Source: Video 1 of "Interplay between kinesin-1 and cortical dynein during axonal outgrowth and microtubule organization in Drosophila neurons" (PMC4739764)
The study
The authors grow neurons from the brains of third-instar Drosophila larvae on Concanavalin A-coated coverslips, and also use Drosophila S2 cells, to ask how motor proteins move and orient microtubules as cell processes form and grow.

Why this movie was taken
It follows microtubules already present in a growing axon. The cultured neuron expresses tdEOS-αtubulin (tubulin with a photoconvertible tag). A small area of the nascent axon was lit with 405 nm light to convert the tag there; the red signal is presumably the converted tubulin. No drug or knockdown is mentioned; the culture age is not given. Single panel after an opening title card. Images were taken every 30 s for 5 min; a clock in seconds is printed, reading 300 sec in the last frame. Scale bar 5 µm. Blue and yellow arrowheads are drawn on the frames; the paper does not explain them.

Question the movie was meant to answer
Do the marked microtubules change position along the nascent axon over time, and if so, in which direction or directions?

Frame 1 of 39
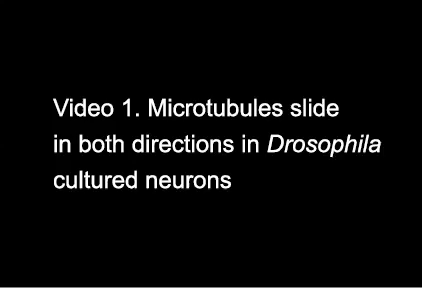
A young Drosophila brain neuron builds its axon around a bundle of microtubules, polar polymers of tubulin that serve as both scaffold and transport track. The bundle can change in two ways: polymers grow and shrink at their ends, or motors push whole polymers lengthwise past one another. Work in fly neurons and S2 cells indicates that kinesin-1 slides microtubules against each other, minus ends leading, and so drives early process outgrowth (PMC7021487, PMC9550224). Dynein anchored at the cortex walks toward minus ends, so it should push microtubules with their plus ends leading. Wrongly oriented, minus-end-out polymers would then be cleared back to the cell body (PMC9550224), leaving plus ends pointing toward the axon tip.

Uniformly labelled tubulin would hide such sliding, so a short stretch of tdEOS-αtubulin is photoconverted in the nascent axon. Converted tubulin in polymer marks microtubules that already exist. Sliding should carry discrete marked segments out of the zone; growth alone would add mostly unconverted subunits, while freed converted subunits should spread as a diffuse haze.

No neuron is visible yet: this frame is only a title card, stating the authors' conclusion that microtubules slide in both directions. The axon's starting state, and whether marked polymers move toward the tip, the cell body or both, remains to be seen.

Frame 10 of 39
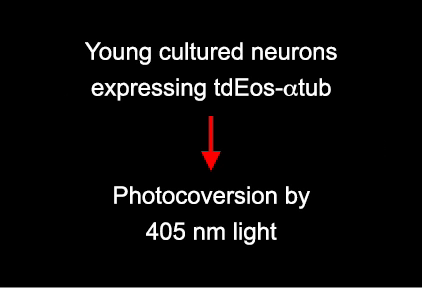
The neuron itself has still not been shown; a second text card gives only the preparation, young cultured neurons expressing tdEos-αtubulin and then photoconversion with 405 nm light, so nothing can yet be said about microtubule movement.

The card does stress that the cells are young. In other work on cultured fly neurons, microtubules in newly forming axons have mixed polarity and slide actively, whereas mature axons have mostly plus ends out and much less sliding. If this axon is at that early stage, motors could plausibly drive polymers both ways.

Violet light breaks the Eos protein backbone irreversibly, so a converted tubulin keeps its mark. The light converts free dimers as well as polymer, but free dimers should diffuse out of the lit zone within seconds, well inside the 30 s imaging interval. Compact marked segments that persist should therefore be mostly microtubules.

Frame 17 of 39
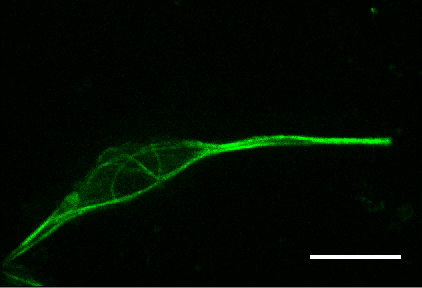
The axon now appears, and its microtubules are not one uniform cable. Unconverted tdEOS-αtubulin marks a dense, straight bundle that opens into a wider stretch about 8 µm long and 3 µm across, then gathers again into a narrow process. In the wide stretch, thinner strands, probably single microtubules or small bundles, cross the space and curve along its edge, while a thicker bundle runs along the other side.

Microtubules are stiff, so these arcs suggest they are being pushed lengthwise or bent to fit the membrane; motor-driven sliding could do this, but so could growth against the cortex, and one still image cannot separate them. The splayed region may be a swelling or a growth-cone-like expansion. It could even be the cell body, which in another young neuron of the same study is only about 5 to 6 µm across. Neither cell body nor axon tip can be identified with confidence, so the two directions along the axon cannot yet be named.

No converted tubulin or clock is visible, so this is probably the state before photoconversion. The tightly packed bundle shows why marking is needed: sliding polymers within it would be indistinguishable.

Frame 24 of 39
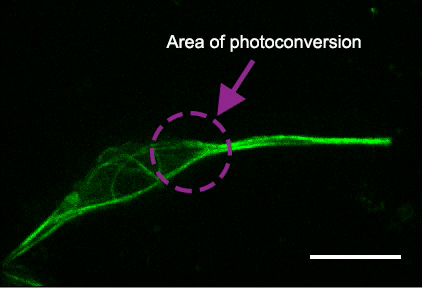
The microtubule array has not changed: the same image is held, with the target zone now marked. The strands keep exactly the same arcs and crossings, so this tells us nothing about their stability, but it supports the earlier reading that this is the state before conversion.

The chosen zone, a little over 4 µm across, spans the point where the splayed microtubules gather into the tight bundle. It takes in the thick bundle along one edge, fainter strands along the other, and the start of the packed shaft. Marked polymers could therefore leave toward the shaft or into the wide stretch, where sparse strands should be easier to follow singly.

Microtubules longer than the zone would be marked over only part of their length. If motors slide them, that marked part should travel as a unit; if they only grow or shrink at ends outside the zone, it should stay put. Opposite movements from this one zone would argue against simple drift of the whole axon.

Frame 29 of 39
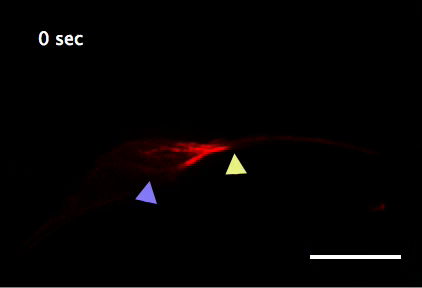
The neuron now carries a marked set of microtubules. Converted tdEOS-αtubulin is concentrated in a forked array about 3 to 5 µm long, where strands from the two sides of the wide stretch merge into the shaft. Because it follows filaments rather than filling the cytoplasm, most of it is probably in polymer. The fainter signal along the shaft and through the wide stretch, which already reaches the opposite narrow process, could be freed dimers that have spread, slight conversion outside the zone, or bleed-through. Most of the arcs seen earlier cannot be made out now; they are probably still there but unmarked, which this signal cannot confirm.

This is time zero, so no sliding can be claimed yet. The marked array ends close to one arrowhead at the shaft, while the other lies about 2 µm beyond the bright part of the thick bundle, a gap that a sliding segment would have to enter.

The far shaft now bends where it was straight before conversion, so the axon itself can shift, and movement must be judged relative to it.

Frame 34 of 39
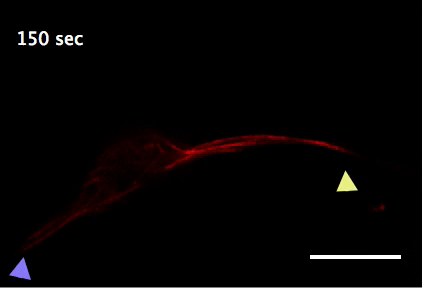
Motors are probably pulling the marked array apart, sliding microtubules out of the converted zone. On the shaft side the marked front gains about 6 µm in 150 s. From 60 s a compact bright segment is separate from the fork, and it travels another 3 µm or so by 150 s, about 2 µm/min, while staying roughly 2.2 to 2.6 µm long. A segment that moves without lengthening is what a sliding polymer or bundle should do. Its speed is uneven, slowest between 90 and 120 s and fastest just after.

On the other side, a short marked strand appears at 60 s along the edge of the wide stretch, separated from the fork by a dimmer gap, and by 150 s marked filaments are resolved in the opposite process. This movement is less certain. Faint converted tubulin already filled that process at the start and doubled within 30 s, more like spreading dimers than an advancing front, and no single filament can be followed across the 8 µm between.

The fork loses about 40% of its signal without the total falling, so the mark is mostly redistributed rather than bleached. End growth could match these speeds but would add mainly unmarked subunits. If both exits are real, simple axon drift cannot explain them. Opposite movements would fit a mixed-polarity array driven by kinesin-1, dynein or both, though the movie does not identify the motor.

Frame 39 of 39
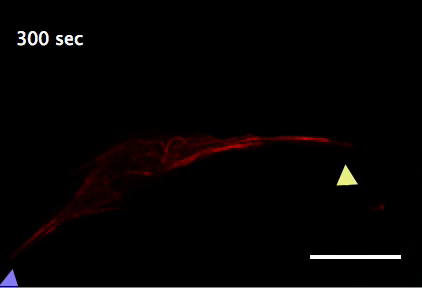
The motors seem to keep working on the array, but now they bend and rearrange microtubules more than they export them. On the shaft side, the front of the marked segment holds almost still for the whole 150 s and ends about 0.5 µm behind where it stood, so the earlier run has stopped. More marked polymer fills the shaft behind it. On the opposite side, no clear front advances, because marked strands already reach the far end of the visible process; they do become brighter, by about a third overall, suggesting that polymer is still arriving.

Near the old fork, a bundle folds into a sharp hook by 210 s that has opened out again by 270 s, and a single strand forms a tight arch by 300 s. Stiff microtubules curve this sharply when loaded, so these are probably being pushed while an end is blocked or crosslinked; the hook's release would fit such a block giving way. From 180 s strands also bow out of the bundle, and the splayed region reaches about 3 µm into the former shaft, as if crosslinks gave way or the axon widened there.

Overall, the movie supports sliding along the shaft and, less certainly, sliding the opposite way. Without an identified cell body or axon tip, neither direction can be called anterograde or retrograde.

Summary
A young Drosophila neuron fills its axon with microtubules that motors can push lengthwise. Before conversion (frames 17 and 24), tdEOS-αtubulin shows a tight shaft bundle opening into a wide stretch of curved strands, then regathering into a narrow process. At 0 s, converted tubulin is concentrated in a forked array where the wide stretch meets the shaft. By 150 s, the marked front has advanced about 6 µm along the shaft. From 60 s it is led by a compact segment that travels at about 2 µm/min without lengthening, while fainter marked strands appear in the opposite process. From 150 to 300 s, the shaft front holds within about 0.5 µm, the opposite process brightens without a clear advancing front, and strands near the fork hook, arch and splay.

Sliding probably explains the export, since end growth would add mostly unmarked subunits and lengthen a segment rather than carry it. In other work, kinesin-1 slides microtubules during early outgrowth and cortical dynein sorts them by polarity; this movie identifies neither motor.

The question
Yes, marked microtubules change position, apparently in both directions, but the movie answers this only partly. Frame 29 (0 s) shows marked polymer concentrated at the fork; frame 34 (150 s) shows it several micrometres along the shaft and as filaments in the opposite process; frame 39 (300 s) shows it still on both sides. The shaft movement is clear. The opposite movement is less secure because faint signal filled that process at 0 s, doubled within 30 s as spreading dimers might, and single filaments cannot be followed throughout. Drift of the whole axon could not explain opposite movements. Without an identified cell body or tip, neither direction can be called anterograde or retrograde; if the wide stretch is itself the cell body, both exits would lead outward.

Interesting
1. A marked bundle hooks sharply by 210 s and has opened out by 270 s, and a strand forms a tight arch near the old fork by 300 s. They may be buckling because a motor pushes while one end is held. The shapes are clear, the cause moderately likely. Faster imaging with a plus-end marker would separate pushing from growth against the cortex; inhibiting motors should reduce the bending.

2. The shaft front runs about 6 µm in 150 s, then stops and stays put for the next 150 s. Crosslinks, opposing motors or an obstacle farther along may hold it. The stop is clear, its cause a guess. Faster imaging with fixed reference marks, with kinesin-1, dynein or crosslinkers depleted, would test this.

3. The splayed array extends about 3 µm into the former shaft, with strands bowing out from 180 s. Lost bundling or a wider axon could let strands separate, perhaps through sliding itself. The splaying is clear, its cause a guess. A membrane marker would show whether the axon widens first, and changing crosslinker levels would test bundling.

